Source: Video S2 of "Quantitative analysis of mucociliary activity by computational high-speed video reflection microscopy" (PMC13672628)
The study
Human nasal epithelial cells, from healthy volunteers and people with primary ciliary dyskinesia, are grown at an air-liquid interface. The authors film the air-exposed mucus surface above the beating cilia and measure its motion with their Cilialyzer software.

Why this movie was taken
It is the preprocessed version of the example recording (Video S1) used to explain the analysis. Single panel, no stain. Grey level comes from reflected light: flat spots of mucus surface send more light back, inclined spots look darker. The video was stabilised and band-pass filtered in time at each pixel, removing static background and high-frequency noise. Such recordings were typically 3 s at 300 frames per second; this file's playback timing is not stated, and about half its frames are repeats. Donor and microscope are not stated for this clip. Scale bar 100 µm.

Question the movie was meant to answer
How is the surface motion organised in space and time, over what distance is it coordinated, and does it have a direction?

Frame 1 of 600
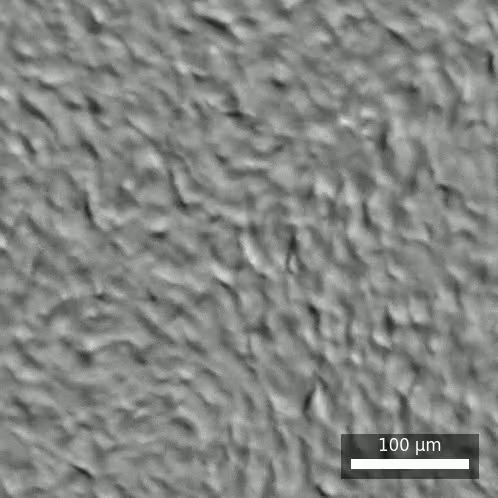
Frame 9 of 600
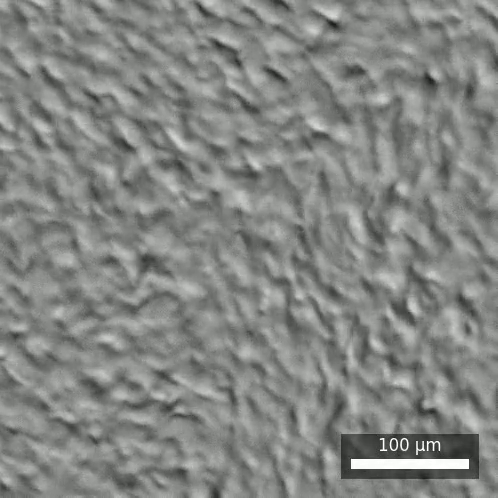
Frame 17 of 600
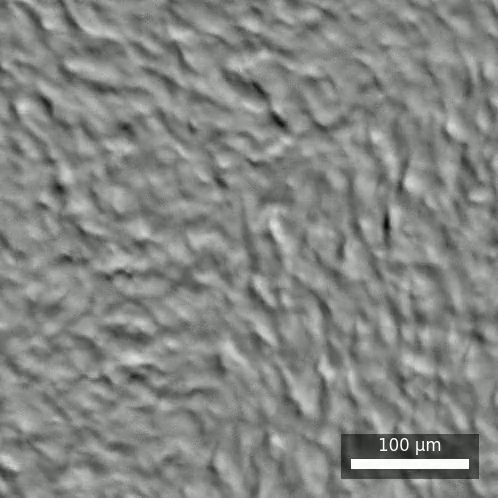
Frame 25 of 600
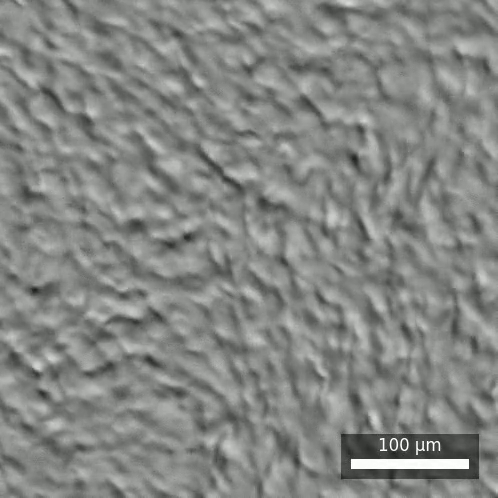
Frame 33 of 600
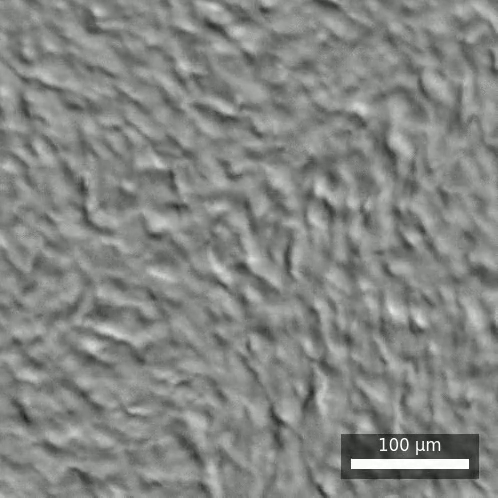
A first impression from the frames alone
A sharp frequency step between adjoining patches, with repeated phase slips instead of locking. SEEN: A patch about 30 µm long repeats every 29 to 30 frames, about 20 times, while the adjoining stretch repeats about every 36. The bands meet irregularly at a narrow junction and the faster patch gains about three to four cycles over the clip. KNOWN: Coupled oscillators lock when coupling outweighs their frequency difference; otherwise they slip. INFERENCE: Mucus and fluid coupling across this junction seems too weak for locking even within one or two cell widths. The roughly 6:5 ratio may be coincidental. Cell-specific beat rate, mucus load, or a gap of non-ciliated cells could set the step.

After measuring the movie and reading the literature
Neighbouring mucus patches beat at different rates
On one cultured nasal cell layer, two touching patches of rippling mucus keep different beat rates (about 30 versus 37 movie frames per beat) and drift steadily out of step without clear slips, and this is one of 29 such borders in a field whose patchy beat rates the source paper already describes.

Cilia beating under a thin mucus film make its surface ripple, so ripple rate reports local beat rate. The first reader saw two adjoining stretches rippling at different rates and proposed a sharp step with repeated phase slips. What sets the step cannot be tested here: no cilia are imaged.

The step is real at this border (1 of 1). The lower patch repeats every 29.6 frames and the upper stretch every 36.6, each keeping its rate in both halves and all thirds. Second harmonics match, and the raw movie of the same field shows the same peaks. Power hands over across about 17 µm. The strip between is messy: it carries both rates and its main period changes between thirds. The fast patch belongs to a larger, graded region, and against that region's median the step is 3.0 rather than 3.9 cycles per 600 frames.

Slips are not shown. A slipping pair lingers near one phase and then jumps. At 4 of 4 points in the slow stretch the phase drifts almost steadily, about three cycles in all, within the range of sites over 100 µm away. Singularities do not gather at the junction. Yet three turns are few, and a moderately pulled synthetic pair would be easily missed. Two measurements lean the other way. The strip follows the fast patch for 129 frames (null 95th percentile 119) and at y 46 slightly exceeds the null for locking. Across the field, 5 of 25 borders exceed the null 95th percentile where about one is expected, although the mean percentile is 0.54 and borders share patches. Some pulling is possible; optical blending of neighbours would give the same sign.

The border is not unique. Twenty-nine touching patch pairs in this field differ by at least 3 cycles, six by 3.5 or more with both patches sizeable. The independent movie S4 has five and none, so the repeat is weak. Large steps remain a minority: 6.7% of reproducible pixel pairs 20 µm apart. The rate map persists between halves (centroid r = 0.85).

The source paper describes a patchy beat-rate map, measures patch size and discusses frequency discontinuities, finding only a weak link to coordination. Its figures could not be viewed. Zebrafish nose shows stable frequency patches that exclude global synchrony, and Volvox shows double-peaked spectra between differently paced groups.

Inference: an ordinary border in a known mosaic, in this one field. New is only the phase drift followed across it; longer recordings with cilia imaged directly would decide about pulling.

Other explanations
1. Weak pulling or intermittent slips at this border. For: strip at y 46-58, and 5 of 25 borders above null. Against: no pause-and-jump between the main patches at 4 of 4 points. 0.2.
2. Optical blending of two adjacent signals in the strip. For: both peaks coexist, amplitude nulls; neighbouring sites would also show raised R without coupling. Against: pure rates on both sides. Likely contributes to the irregular junction (0.6), cannot make the rate step. Not separable here.
3. Spectral speckle from a uniform noisy field. Against: half-to-half agreement and matching harmonics. Under 0.03.
4. Filter, stabilisation or repeated frames. Against: raw S1, no identical frames. Under 0.02.
5. Non-ciliated gap, mucus load or cell-specific rate as the cause: untested.

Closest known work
Nearest: PMC9940908 (opened, passages): zebrafish nose and brain. Frequency patches stable over 10 min rule out global synchrony; coherence falls at 20-30 µm. Differs: fish, cilia imaged directly, coherence rather than drift. Left as new: only phase drift followed across one border in a human nasal culture.
PMC13672628 (source, opened): patchy map and frequency discontinuities; no border phase tracking in the text.
PMC4528573 (opened, passages): Volvox; recurrent phase defects and double spectral peaks between groups of different frequency, like the strip here; flagella with a hydrodynamic model.
PMC3973360 (opened, passages): Chlamydomonas; true slips between otherwise locked flagella; no locked plateau between the main patches here.
PMC8827335 (opened; search words gave no match): earlier reflection microscopy of animal airways.
PMC11870595 (opened, passages): mouse ependyma domains of beat direction, beat rate varying across the field.

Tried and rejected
Slip reading at the main pair: tested by R, longest flat run and phase-dependent drift; no excess. Field-wide border test: mixed, 5 of 25 above null on each measure, mean percentile 0.54. Singularity clustering: none. Speckle: rejected. Filter artefact: rejected. My first step count (30 clusters here, 32 in S4) is withdrawn as support: it counts tiny islands, and the patch-based count gives 29 and 5 pairs. The same call shows large steps are a minority: of reproducible pixel pairs 20 µm apart, 6.7% here and 7.4% in S4 differ by 3 or more, 1.8% and 4.1% by about 4. S4 maps are less reproducible (r = 0.37, 21% usable). S4 phase test not possible.

